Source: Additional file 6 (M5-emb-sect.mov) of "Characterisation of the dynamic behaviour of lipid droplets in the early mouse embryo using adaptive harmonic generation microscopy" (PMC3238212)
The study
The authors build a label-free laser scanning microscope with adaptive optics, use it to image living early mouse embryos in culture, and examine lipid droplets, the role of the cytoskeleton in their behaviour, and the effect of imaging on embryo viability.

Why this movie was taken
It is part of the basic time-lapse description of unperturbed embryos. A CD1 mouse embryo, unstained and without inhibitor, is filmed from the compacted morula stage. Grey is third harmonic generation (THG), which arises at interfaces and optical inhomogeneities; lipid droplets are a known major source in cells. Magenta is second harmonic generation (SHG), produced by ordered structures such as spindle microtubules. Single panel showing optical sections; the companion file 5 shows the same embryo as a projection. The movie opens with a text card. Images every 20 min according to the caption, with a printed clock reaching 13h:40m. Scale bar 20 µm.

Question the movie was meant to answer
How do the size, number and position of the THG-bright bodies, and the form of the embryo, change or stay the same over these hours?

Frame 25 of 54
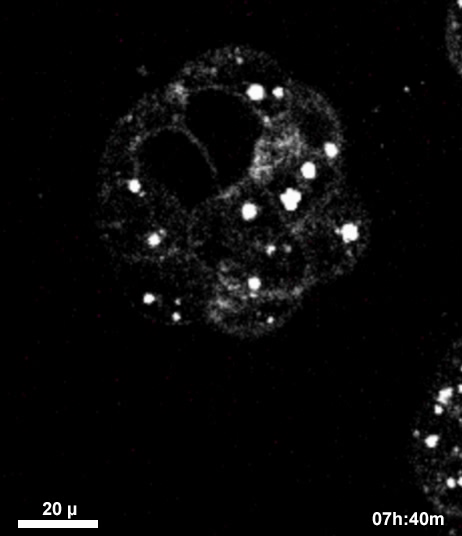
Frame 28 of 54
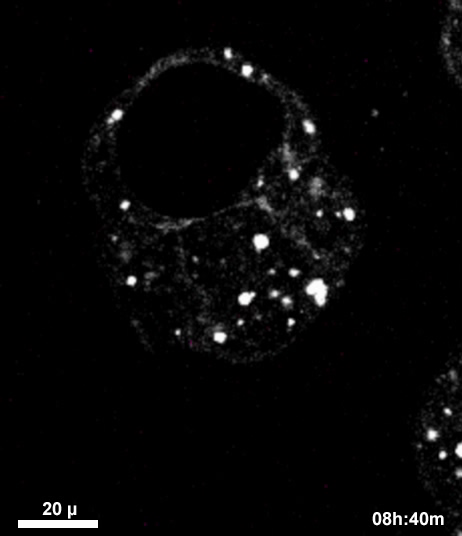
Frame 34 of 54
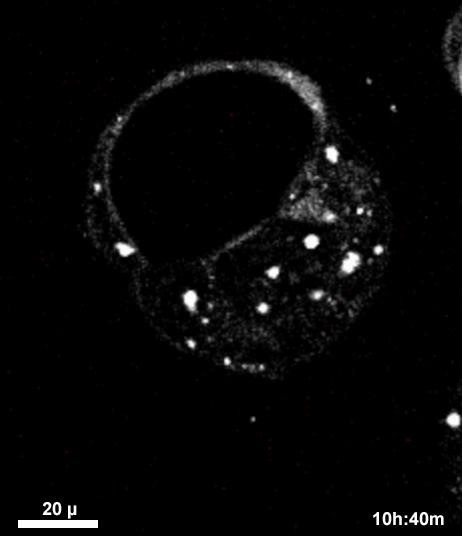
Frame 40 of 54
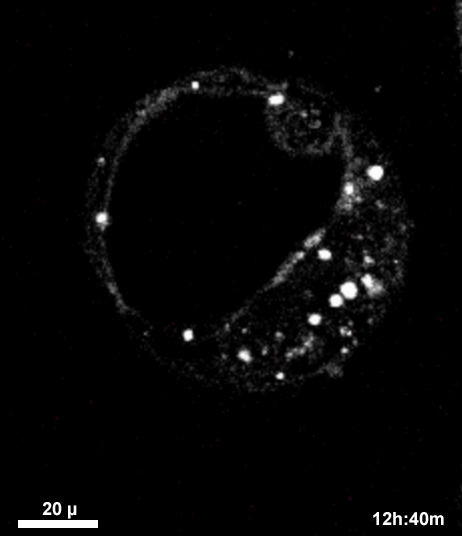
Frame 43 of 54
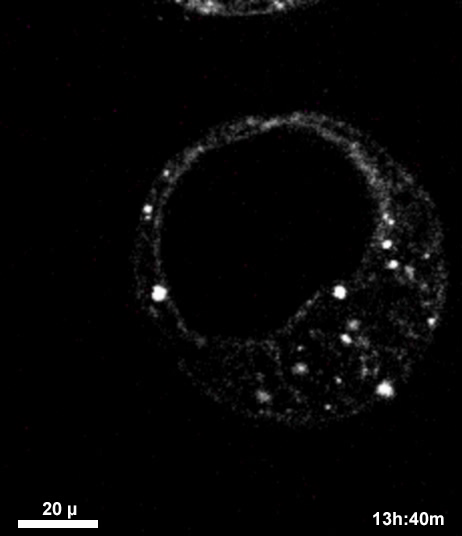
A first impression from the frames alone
A thin hazy THG sheet may be trophectoderm processes spreading over the inner cell mass. Seen: a finely textured THG line borders the cavity side of the cell mass. It is traceable in frames 28-29 and continuous in frames 33-35 with a sharp-cornered hazy wedge at the upper right junction. By frames 40-41 it is a thicker, brighter, straight band, while the lower left part of the interface has little or none. Its texture matches the mural wall better than the cell mass, and the interface beneath is unusually flat. Established: trophectoderm cells of nascent mouse blastocysts can extend juxtacoelic processes over the inner cell mass. Inference: this may be a label-free view of such processes, with the wedge as their base. They could smooth the interface and temporarily isolate inner cells from cavity fluid. The notes record only the flattening, not this layer.

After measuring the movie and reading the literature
Thin bright layer partly lines inner cell mass
In one optical section of one living mouse embryo, a bright layer about 2 micrometres thick lines about half of the inner cells' cavity-facing surface for some three hours, but it does not spread, and which cell it belongs to cannot be told from this movie.

When the mouse embryo hollows out, its inner cells come to lie against fluid on one side. The first reader saw a hazy line there and proposed that wall cells were spreading over the inner cells.

First, the limits. Identity needs a z-reslice or a membrane or lineage label; neither can be had from one optical section of one embryo every 20 minutes. The spreading claim could be tested, and it failed.

The line is real. In 10 of 10 frames (32-41) the middle stretch of the surface is 2.4-5.5 times brighter than tissue 4-10 µm below, and about as bright as the inner face of the mural wall. It is mostly about 2 µm thick. The lower-left stretch passes a twofold contrast in only 2 of the same 10 frames. A link to the upper-right junction without a gap over 2 µm is measured in 8 of 10 frames; frames 37 and 39 have gaps. A sharp-cornered wedge sits at that junction in frames 33-36.

The far end of the band does not advance. It goes from 38.5 to 30.5 µm, with a slope of -1.9 to -2.8 µm per hour at four thresholds (p 0.04-0.06), although the origin moves with the cavity. In frames 28-29 the layer is inconsistent, and after 41 it exceeds the contrast in 4 of 5 frames but with gaps up to 10 µm. The bright wedge becomes shallower to frame 40, then its depth signal partly returns in 41-42, so a shifting section could explain it.

What the layer is remains open. A shelf of a neighbouring trophectoderm cell fits the wedge and the wall-like brightness. Ordinary cavity-facing membrane fits equally well: the paper says membrane signal grows more distinct in blastocysts, and its Fig. 3D shows a line over another embryo's cell mass. A flattened inner cell is possible, because primitive endoderm cells flatten at this interface and carry protrusions about 13 µm long. Nothing here tests whether the layer flattens the surface or shields inner cells from fluid.

Other movies do not help. File 5 is the same embryo in projection, file 7 is thresholded droplets, and inhibitor-treated embryos show no cavity in the frames viewed. Fig. 5 has no cavity section.

The paper prints the band in Fig. 4B at 13 h, without comment. Trophectoderm processes over inner cells are, from memory, described in older work I could not retrieve. At best this is a label-free example of a known kind; the original stacks could show whether the sheet joins a wall cell.

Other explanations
1. Ordinary cavity-facing membrane or cortex, seen best where the surface stands steeply to the section (about 35%). FOR: THG arises at interfaces; the Fig. 3 legend says membrane signal becomes more distinct in blastocysts; the inner wall face is bright; Fig. 3D has a line over the whole cell mass of another embryo; a faint lower-left line appears in frames 39 and 41. AGAINST: strong asymmetry in 8 of 10 frames and a bright patch at a roughly fixed place. Surface tilt cannot be measured here.
2. A flattened inner cell at the cavity face, such as an early primitive endoderm cell (about 25%). FOR: PMC11906357 shows such cells flatten at this interface and carry protrusions averaging 13.4 µm. AGAINST: wall-like brightness and mostly unbroken link to the junction; the embryo is in its first hours of cavitation, though no stage marker exists.
3. Changing focal plane or embryo rotation as the sole cause (about 5%; likely a contributor). FOR: embryo shift at frames 41-42 and cavity objects in 39-40. AGAINST: present in 10 of 10 frames.
4. Noise, repeated frames or display scaling: contradicted as the main cause by the internal control.

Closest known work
Nearest opened: PMC11906357 (passages). Same: cells flattening at the ICM-fluid interface and protrusions of similar length. Differs: primitive endoderm, mosaic fluorescent labels. What is left as new is only an unlabelled THG time course of a one-sided layer in one embryo, of unknown identity.
PMC3238212 (opened; source): prints the same band in Fig. 4B and a similar line in Fig. 3D, without analysis.
PMC13641924 (opened, passages): trophectoderm cell positioning; passages read show no process over the cell mass.
PMC5680175, PMC12621310, PMC4034423 (opened, term searches): no passage found on such processes.
Juxtacoelic trophectoderm processes (Fleming and colleagues, 1980s) and trophectoderm filopodia (Salas-Vidal and Lomeli) are recalled from memory and were not retrieved by searches 19, 20, 22, 24, 27, 28, 32, 33, 37; they are leads only. Search 23 returned no label-free THG account.

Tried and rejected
Spreading: rejected, slope zero or negative at four thresholds. First polar segmentation leaked through the lower-left rim and was discarded; the ray-based boundary is unreliable at that notch in several frames. My earlier wording that the layer breaks throughout frames 38-40 was too strong: measured gaps above 2 µm are in 37 and 39 only. My earlier "persists to frame 46" is narrowed to 4 of 5 frames, with gaps. Projection movie cannot resolve the layer.

